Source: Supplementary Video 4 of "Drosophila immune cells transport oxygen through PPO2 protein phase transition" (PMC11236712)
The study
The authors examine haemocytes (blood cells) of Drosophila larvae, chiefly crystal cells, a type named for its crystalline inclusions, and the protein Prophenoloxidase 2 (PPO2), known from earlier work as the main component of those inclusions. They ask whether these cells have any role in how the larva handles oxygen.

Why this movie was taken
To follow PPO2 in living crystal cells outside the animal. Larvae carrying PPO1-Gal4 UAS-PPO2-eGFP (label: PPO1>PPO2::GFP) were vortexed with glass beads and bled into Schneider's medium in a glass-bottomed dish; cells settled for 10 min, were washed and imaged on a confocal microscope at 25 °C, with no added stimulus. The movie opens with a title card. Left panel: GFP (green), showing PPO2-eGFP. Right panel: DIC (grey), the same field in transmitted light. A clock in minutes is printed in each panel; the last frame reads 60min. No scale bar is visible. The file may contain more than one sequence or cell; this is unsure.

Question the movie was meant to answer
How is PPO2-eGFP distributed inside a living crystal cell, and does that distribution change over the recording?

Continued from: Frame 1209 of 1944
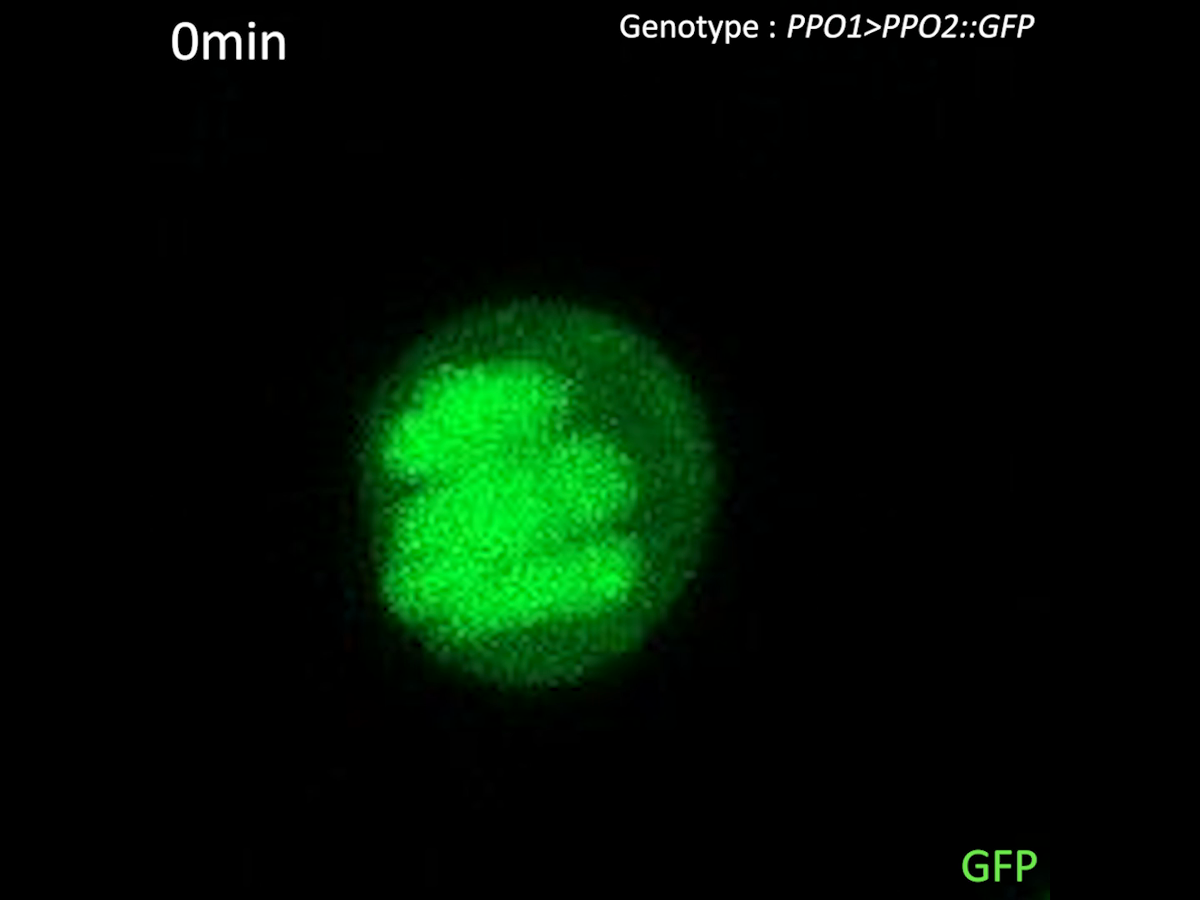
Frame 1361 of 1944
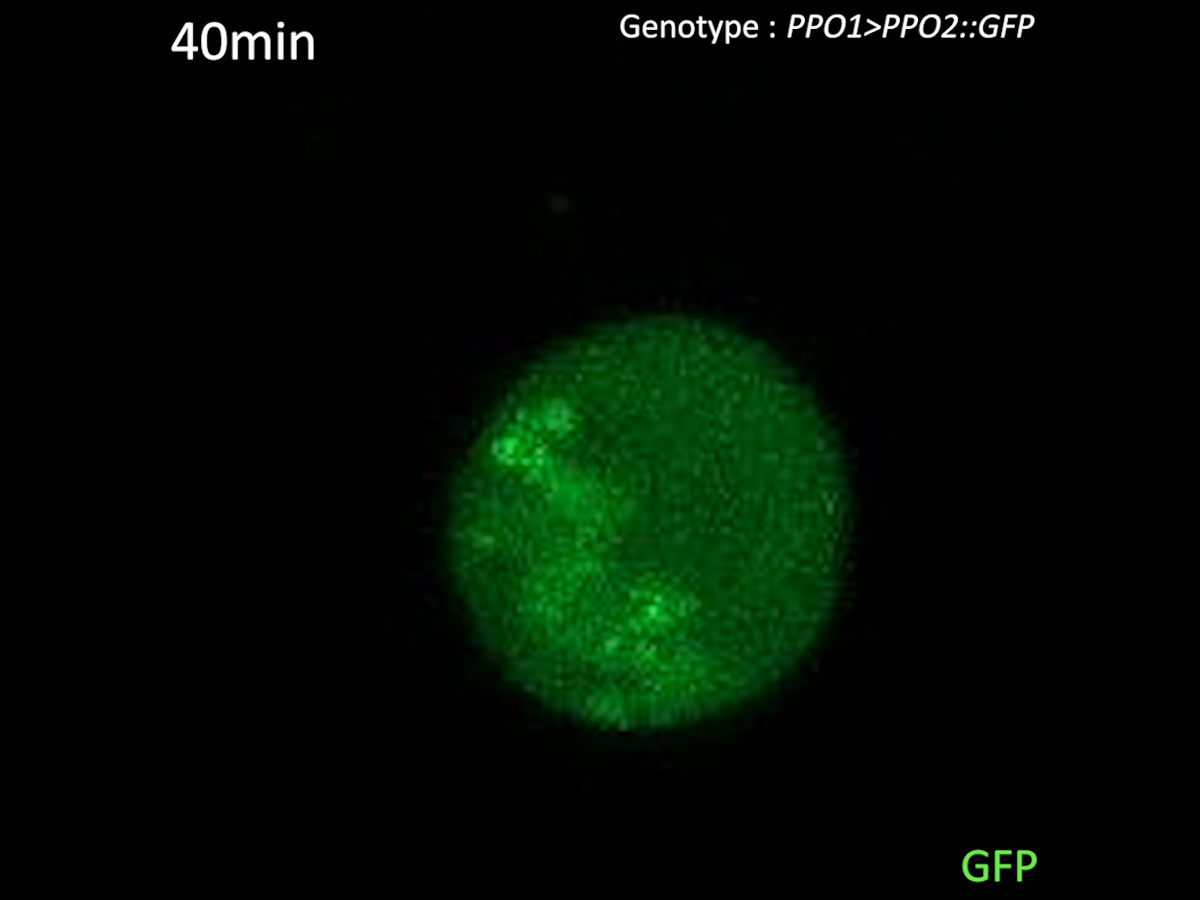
PPO2-eGFP is leaving the condensed state inside a crystal cell that stays closed. With assembly already seen in another cell, PPO2 packing is probably reversible. At 5 min the inclusions are still bright, and one is a straight-sided bar, the strongest sign yet of crystal-like packing. By 15 min their edges blur, and through 30 min they fade across much of their area rather than simply shrinking inward as I predicted. By 40 min only faint patches and small bright clusters remain, perhaps the slowest material to dissolve. Loosening throughout the packed protein would explain this, as would thinning above and below the section.

The dispersed signal rises by nearly a tenth in the first 10 min, then declines slowly to a little below its starting level by 40 min, while the inclusions lose almost half their brightness. Bleaching alone should dim both by the same fraction, so it does not fit, and no escaping PPO2 points to rupture. Yet the section as a whole loses about a third of its PPO2-eGFP signal. Protein spreading from slabs in this plane into the rest of the cell could explain part of that; bleaching, focal drift and dilution probably contribute.

The cell also widens and bulges at one end from 10 min, most strongly at 15–20 min, then rounds up, which could mean water uptake or flattening. The trigger remains unknown.

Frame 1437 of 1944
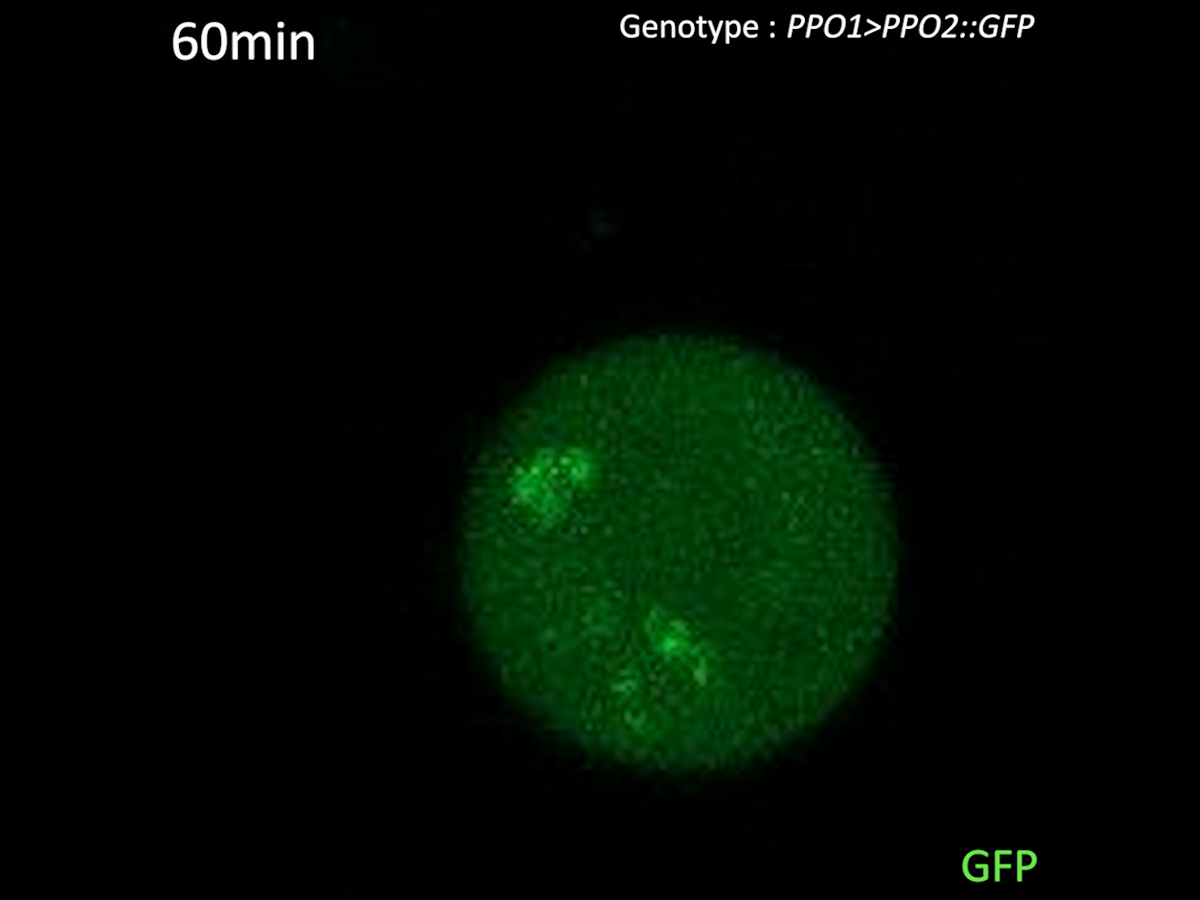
Dissolution is slowing toward a mixed end state, in which most PPO2-eGFP is dispersed but a small resistant fraction stays concentrated. Between 40 and 55 min the crystal cell loses the hazy band of PPO2 that linked the former inclusions. Two main grainy clusters persist to 60 min with much less change, along with a few fainter specks. This strengthens the idea of a slow-dissolving remainder, perhaps tightly packed cores, misfolded aggregates or protein trapped among organelles; DIC could show whether the clusters match refractile granules.

The cell becomes almost perfectly circular and its profile widens by 7–8%, with no PPO2 escaping. Swelling by water uptake now seems more likely, though flattening or a section nearer the cell's middle remains possible. The dispersed signal dims by about 15% even as the haze disappears. Swelling equally in all directions would dilute the protein by roughly this much; some bleaching could act instead or as well. If the cell is swelling, dilution could favour dissolution, but swelling could equally accompany disassembly without causing it.

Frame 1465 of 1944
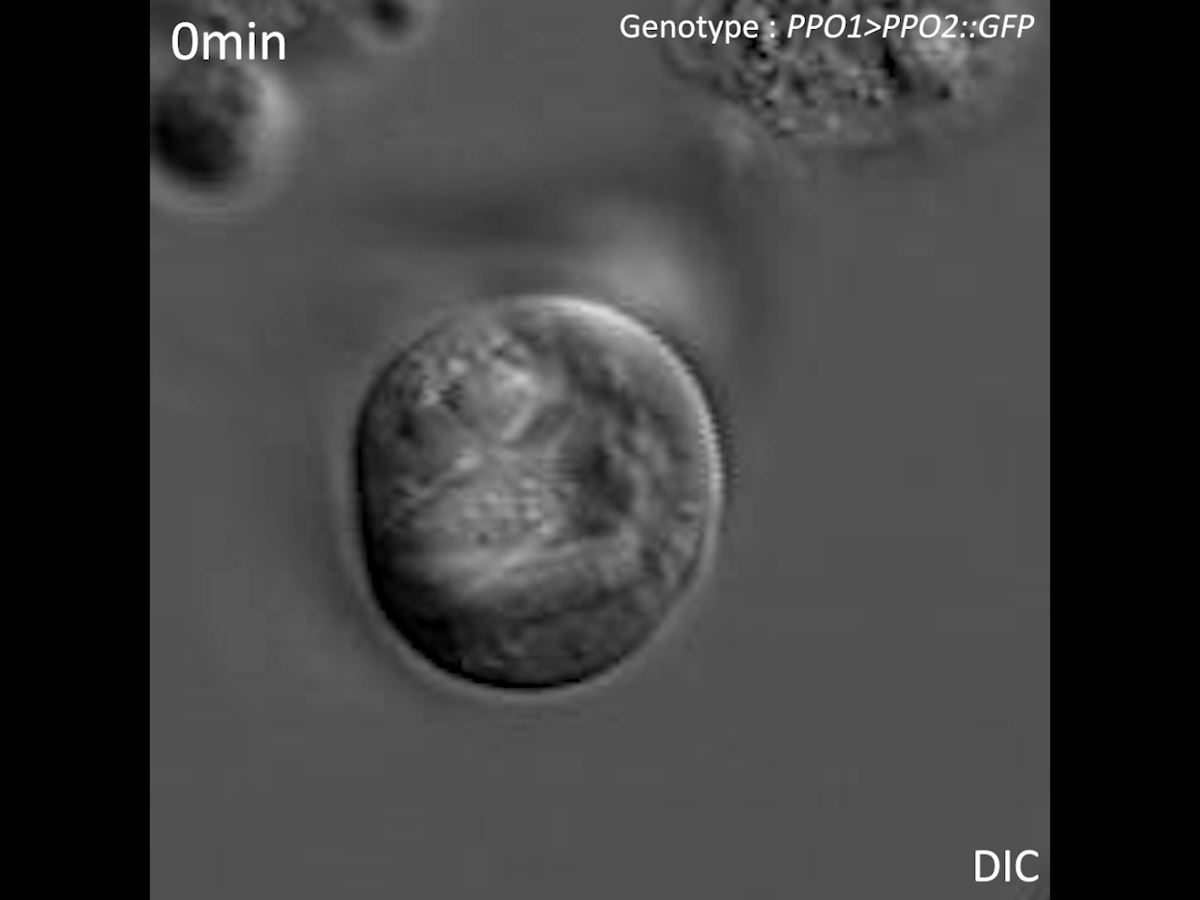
The crystal cell has not re-formed its inclusions; the clock has returned to 0 min, now in DIC, and this is probably the disassembling cell before its PPO2 dispersed. Straight-edged bodies lie inside it, including a short bar and a long ridge crossing the cytoplasm. They fit the blocky, bar-shaped PPO2-eGFP masses at the start of this sequence, and such facets suggest stiff, ordered packing more strongly than anything in the assembling cell. A lattice is still unproven, and without GFP here each edge cannot be assigned to PPO2.

Small granules crowd around these bodies, perhaps organelles displaced by them. The sharp, closed outline supports an intact membrane. One flank is flattened, possibly by rigid inclusions pressing outward. The cell's profile is clearly narrower than the circular one at 60 min, which supports swelling or flattening if the two panels share a scale.

If these bodies are PPO2, their edges should soften from about 15 min and be largely lost by 40 min.

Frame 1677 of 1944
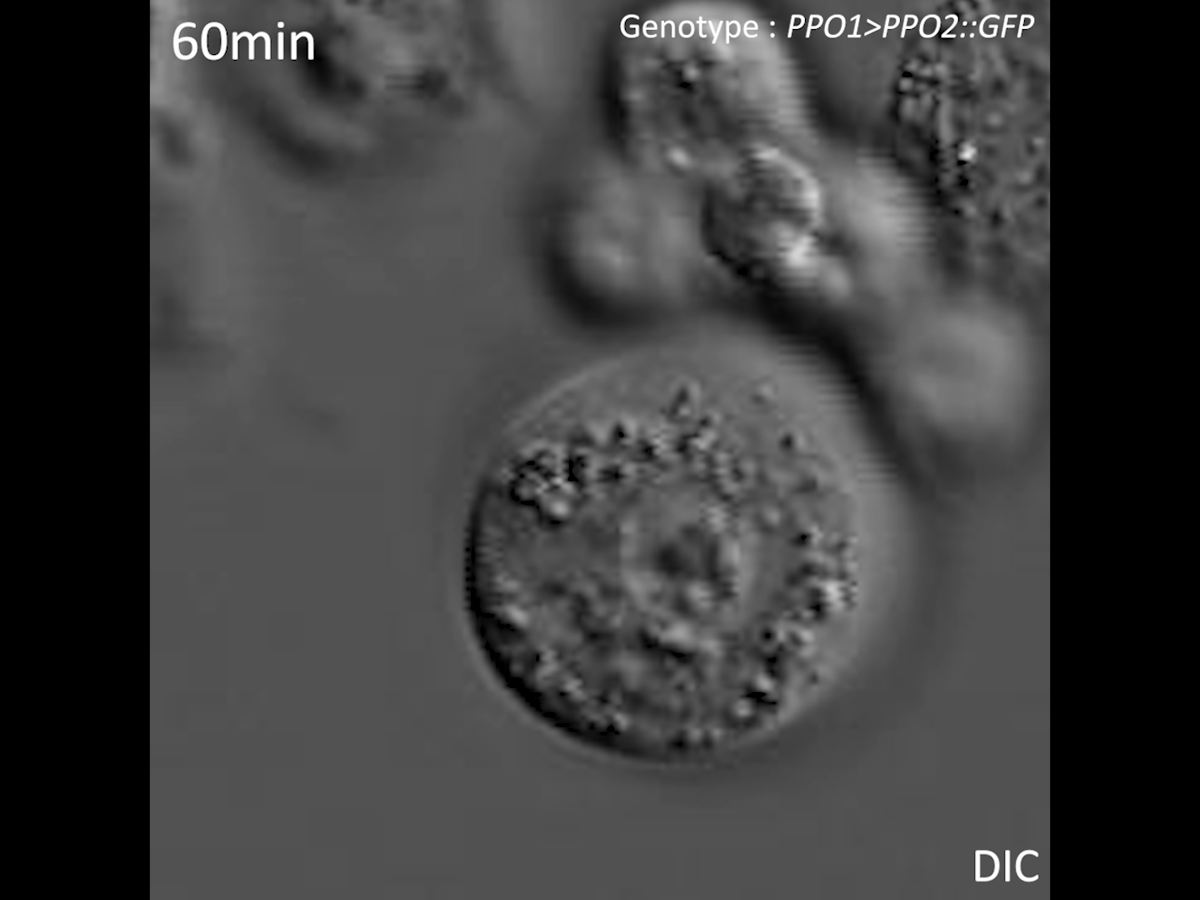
The crystal cell loses its stiff, straight-edged bodies while its membrane stays closed, so the bodies in DIC follow the fate of PPO2-eGFP and are probably PPO2 crystals. At 5–10 min a sharp bar crosses the cytoplasm, beside a bulge of the cell edge that appears by 10 min. By 15–20 min the bar breaks up into thin ridges, and by 35 min irregular lumps have replaced it. My timing was only partly right, since a few oblique ridges last to 45 min, but by 60 min no bar remains.

Cell contents take over the freed space. Refractile granules come to form a broad ring, and a round central outline with a darker core, probably the nucleus and nucleolus, becomes clear, although a shift in focus may help reveal both.

The cell seems to enlarge in two stages. It widens and bulges by 10–20 min, before or as the bar breaks up, and then rounds up. After 35 min a smooth, granule-free margin opens outside the granule ring, faint in DIC but filled by PPO2-eGFP at the same clock times. Any swelling therefore starts before most dissolution and may resume late, so its timing does not show whether it causes the dissolution.

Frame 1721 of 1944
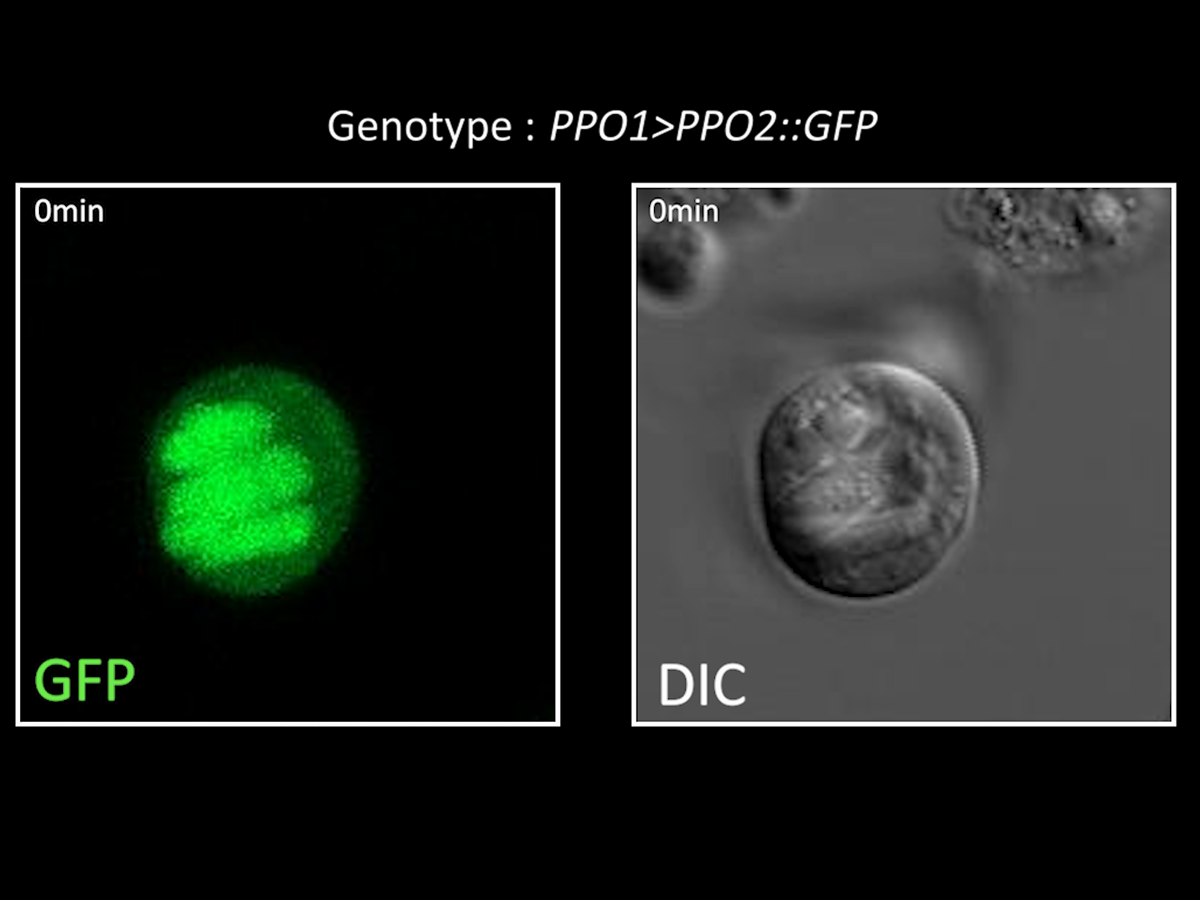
The crystal cell has not rebuilt its inclusions; the clock is back at 0 min, with PPO2-eGFP and DIC now side by side for what is probably the same disassembling cell. The pairing strengthens the case for crystals: the long straight ridge in DIC follows the bar-shaped PPO2 mass along its inner border, and the short bar lies within another PPO2-rich lobe. The middle lobe, however, matches only a grainy area without clear facets, so not all condensed PPO2 gives a sharp refractile edge here.

The inclusions come close to the flattened flank, with only a thin rim of dispersed PPO2 between, which fits stiff material shaping the membrane. The opposite side holds dim, dispersed PPO2. A dark hollow in DIC coincides largely with the PPO2-rich end of the middle lobe, so it is unlikely to be a PPO2-free nucleus in this plane. It may be relief at the edge of an inclusion, or a nucleus lying above or below.

Neighbouring haemocytes carry no detectable PPO2-eGFP, as expected for a crystal-cell driver. If the ridge is a PPO2 crystal, both signals should fade there together.

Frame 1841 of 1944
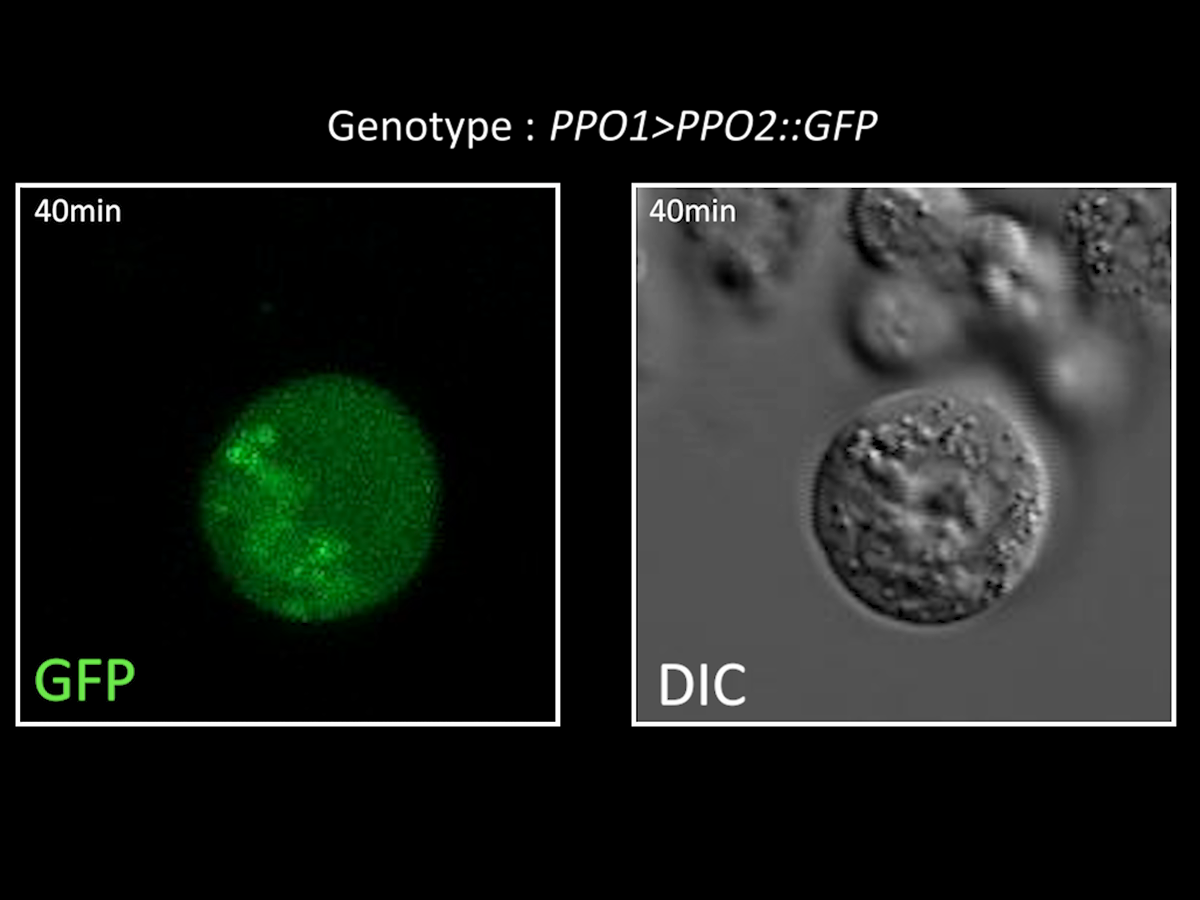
The PPO2 crystals come apart inside a closed crystal cell, and the paired channels largely meet the test I set. At 5–10 min the PPO2-eGFP mass resolves into three stacked slabs, and the lowest coincides with the sharp DIC bar. The surrounding signal rises by nearly a tenth over these first 10 min as the slabs begin to dim, which fits packed PPO2 passing into the cytosol. Between 10 and 20 min the slab edges blur and the lower two run together, but the surrounding signal no longer rises; spread through the rest of the cell, dilution or bleaching may offset further release. The DIC facets fade more slowly: a few straight ridges remain at 20 min, perhaps residual ordered layers, then give way to lumps by 30 min.

By 40 min, one of the two resistant clusters lies close to refractile granules, but most granules carry no extra PPO2-eGFP. The remnant could be trapped among organelles or still be compact protein. The central outline I called the nucleus has no clear GFP-poor counterpart, so PPO2 enters it or that identification is wrong.

The cell turns round as the slabs disappear, perhaps because stiff contents no longer constrain it. Its bulge was still prominent after the bar had blurred, so pushing by crystals alone does not explain the shape.

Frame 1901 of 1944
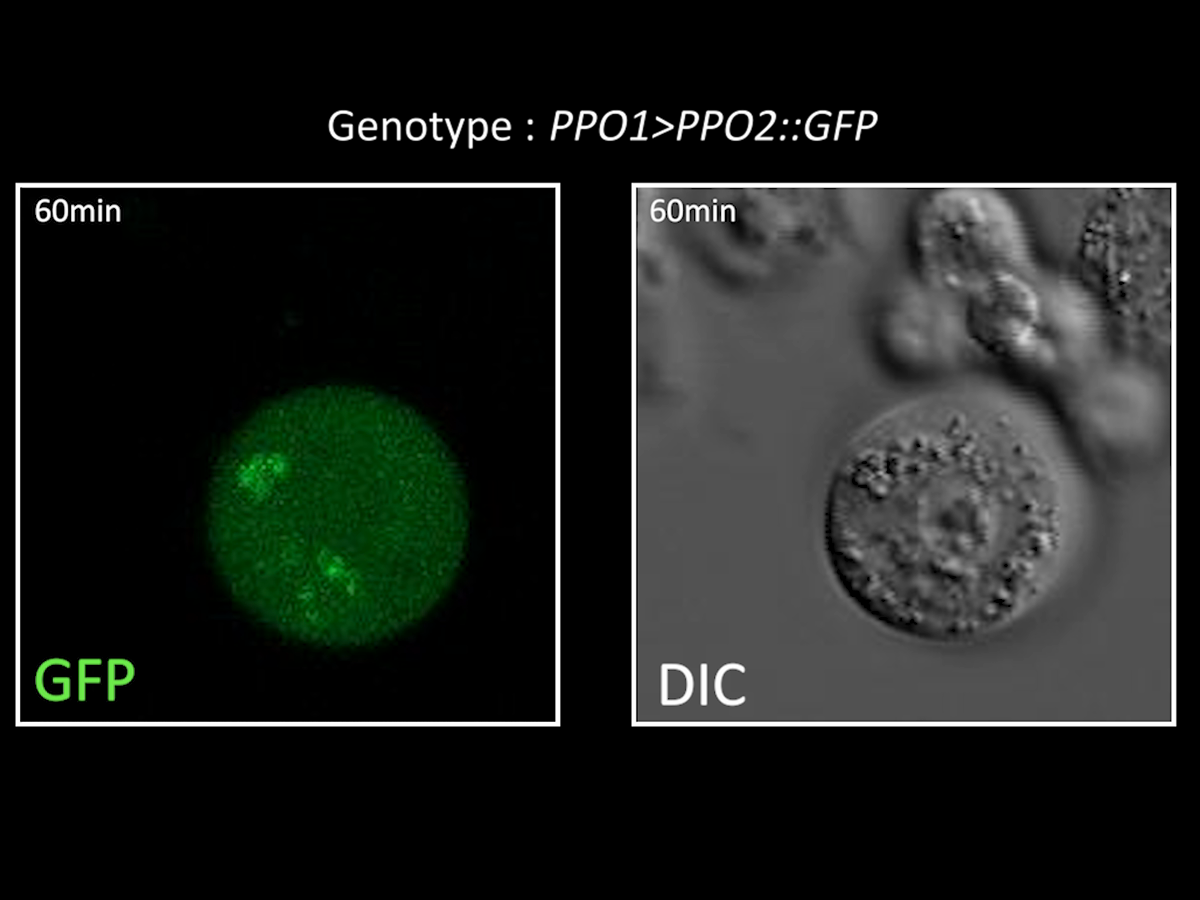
The crystal cell ends with nearly all its PPO2-eGFP dispersed, while a small fraction stays compact. The haze joining the former slabs clears by about 55 min, and the last DIC ridges and short rods give way to largely granular cytoplasm by 60 min, so packed PPO2 and its refractile structure disappear in roughly the same period. Of the two remnants, the one near the cell edge now lies over a cluster of refractile granules, which favours PPO2 trapped among organelles. The other lies over an irregular refractile lump beside the nucleus-like outline, so it could be leftover condensed PPO2. That central outline still lacks a clear GFP-poor counterpart.

PPO2-eGFP also fills a clear margin outside the granule ring, which is faint in DIC, and its profile widens by about 8% from 40 min. Swelling and dilution could explain why the dispersed signal is about 15% dimmer than at 40 min, alongside bleaching or flattening. The boundary stays closed, so PPO2 can leave the crystal-like state without rupture; the trigger, and any link to oxygen, remain untested here.

